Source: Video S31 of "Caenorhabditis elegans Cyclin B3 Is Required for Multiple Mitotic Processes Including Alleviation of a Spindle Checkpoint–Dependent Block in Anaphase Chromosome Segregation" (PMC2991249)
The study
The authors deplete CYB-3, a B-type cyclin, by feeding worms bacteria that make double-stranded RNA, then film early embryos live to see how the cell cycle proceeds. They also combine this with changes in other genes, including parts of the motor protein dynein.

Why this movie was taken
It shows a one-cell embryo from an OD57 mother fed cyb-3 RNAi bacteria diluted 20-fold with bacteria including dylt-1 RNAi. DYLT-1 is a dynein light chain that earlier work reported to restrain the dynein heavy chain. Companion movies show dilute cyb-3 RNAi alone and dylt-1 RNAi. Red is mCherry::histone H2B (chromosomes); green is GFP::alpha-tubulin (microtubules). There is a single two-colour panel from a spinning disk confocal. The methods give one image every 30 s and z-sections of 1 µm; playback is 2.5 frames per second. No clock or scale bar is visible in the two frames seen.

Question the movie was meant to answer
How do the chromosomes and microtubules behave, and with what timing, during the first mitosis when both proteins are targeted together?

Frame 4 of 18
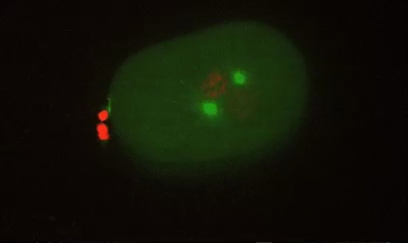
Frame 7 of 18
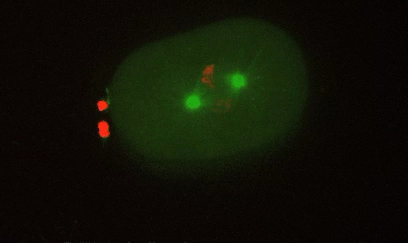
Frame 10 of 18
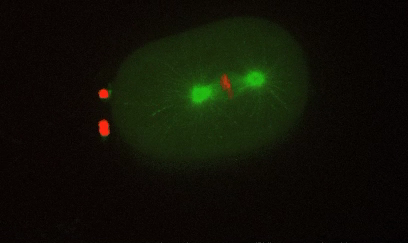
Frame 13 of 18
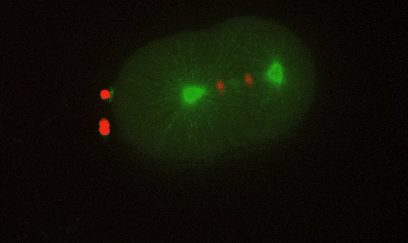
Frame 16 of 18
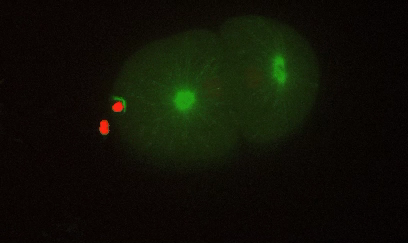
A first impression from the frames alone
Narrow plate lasts about two frames, then sisters separate cleanly despite CYB-3 targeting. Frames: a narrow plate is present in 9–10 and two parallel sets are present in 11, with no visible bridge or laggard in 11–13. The notes report five plate frames with dilute cyb-3 RNAi alone. Inference: loss of DYLT-1 may free dynein to speed checkpoint silencing and so relieve a CYB-3-dependent delay. Plate duration is only part of the interval: the probable envelope breakdown (about frame 6) to frame 11 is near normal. A milder CYB-3 knockdown caused by mixing RNAi bacteria is an equally good explanation.

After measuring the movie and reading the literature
Normal-length metaphase after double knockdown: already published result
In this one worm embryo the chromosomes line up for about a minute and then separate on a near-normal schedule although its mother was fed RNA against cyclin B3; the source paper already reports and plots this, and neither movie nor paper shows whether dynein or simply a weaker cyclin knockdown is the reason.

What cannot be tested comes first. This movie has no readout of residual cyclin B3 (CYB-3), dynein activity or checkpoint protein, so it cannot say why anaphase was on time. It is one embryo, the only double-RNAi movie.

CYB-3 is needed for timely chromosome separation. In Video S8, where it is strongly depleted, no separating pair of sets appears in 43 of 43 frames measured. Here a weak dose against CYB-3 is combined with RNAi against the dynein light chain DYLT-1.

The first reader's description holds for 1 of 1 embryo. A narrow plate occupies frames 9 and 10, and two sets are present in frame 11. Sisters carry similar signal. A synthetic thread of 10 grey units would have been detected between them; fainter ones would not. Two of four frames (11 and 13) show slight red excess there even after matching for green crosstalk, so 'no bridge' means no bright bridge.

The comparison is real but narrow. Dilute cyb-3 RNAi alone held its plate for 5 frames, dylt-1 alone 2, control 4 and the mdf-1 control 3. Control and dilute cyb-3 differ by one plate frame, so single-movie plate counts decide little. From envelope breakdown, the intervals are about 5 frames here, 6 in the control and 8 with dilute cyb-3.

None of this is new. The paper made the movie to show it: dylt-1 'completely abrogated' the delay. Figure 6A prints what looks like this embryo, and Figure 6B gives about 150 s (n=7) against about 245 s (n=6).

The cause is open. The authors infer that freed dynein silences the checkpoint; checkpoint protein and dynein do persist at kinetochores after cyb-3 RNAi. Their dhc-1 experiment supports this less than its title suggests: the stars compare with control, and the double is only modestly above dhc-1(ts) alone, combined p about 0.14 from my bar readings. Meanwhile the rescue arm replaced empty-vector bacteria with dylt-1 bacteria. A later paper found that a long-dsRNA diluent weakens feeding RNAi more than empty L4440, 33.8 against 49.4 seam cells. The only CYB-3 blot is for undiluted RNAi. Paternal condensation, tried as a gauge of knockdown, does not decide.

Judgement: observation confirmed in one embryo and already published; dynein rescue about 48%, weaker knockdown about 42%, cause not determinable from this material. The first reader's caution about mixing bacteria was sound. A lacZ-insert diluent with tagged CYB-3 would settle it.

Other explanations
1) Weaker CYB-3 knockdown by dsRNA competition, about 42% as main cause; UNTESTED here. FOR: Methods mix 10 ul cyb-3 bacteria with 190 ul of control (L4440) or of dylt-1 bacteria. PMC7351582 shows that at the same ratio a long-dsRNA diluent weakens feeding RNAi more than empty L4440 (33.8 against 49.4 seam cells, n=20 and 100; wild type 16). All 3 scored cyb-3 defects (delay, twisting, early pole separation) were rescued together, which weaker knockdown predicts, though dynein release can too. AGAINST: different gene, stage and 50:50 ratio; effect at 20-fold dilution unknown; some dhc-1 interaction may exist independently of diluent. 
2) Embryo variation, about 5% for the group effect. FOR: plate counts overlap closely between single movies (2, 3, 4, 5 frames). AGAINST: Figure 6B means about 150 against 245 s (my reading), starred p<0.05, but small n. 
3) DYLT-1 loss speeds mitosis independently of CYB-3, about 3%: dylt-1 alone about 136 against control 152 s, not starred. 
4) Focus, sampling or display artefact, about 2%: plate edges uncertain by one frame each; two sets in frame 11 are clear.

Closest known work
PMC2991249 (source, opened, not read end to end): same result, same conditions, with counts and the dynein explanation. Nothing in the observation is left as new. PMC7351582 (opened in full): nearest for the rival; same mixing design, different gene (pop-1), tissue and ratio, and it does not mention this study. Left over: only applying that caveat to this experiment. PMC3411242 (passages only): CYB-3 dose affects anaphase timing; repeats the dynein-silencing view; no dylt-1 test in those passages. PMC7660922 (passages only; title says cyclin B3 activates the APC/C): a possible non-dynein route, inference. PMC5818066 (abstract only): kinetochore dynein in the same embryo. Ref 67 (dylt-1/dhc-1 suppression) was not found in checks.

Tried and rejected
1) Tubulin exclusion to time NEB in S31: hidden by compression; works in S5. 2) Late condensation of the posterior pronucleus, a published cyb-3 phenotype, as a gauge of knockdown. Red SD in S31 frames 2-4 was 10.7-12.0 maternal, 1.6-2.1 paternal; in dylt-1 alone 18.9-36.6 and 5.6-13.7. The gap is larger in S31, which would point to some remaining CYB-3 loss and so against the weak-knockdown rival, but gain and focal depth differ, centres were set by hand and n is 1 each, so it does not decide. 3) Plate length or brightness across movies: scale and gain differ. 4) Automatic poles in S30 after frame 11: failed. 5) Embryo-axis segmentation: unreliable. 6) My first S9 plate count of 16-19 was corrected to 16-18 after measurement. 7) My first use of Figure 7 as clean support for dynein was narrowed after opening it.

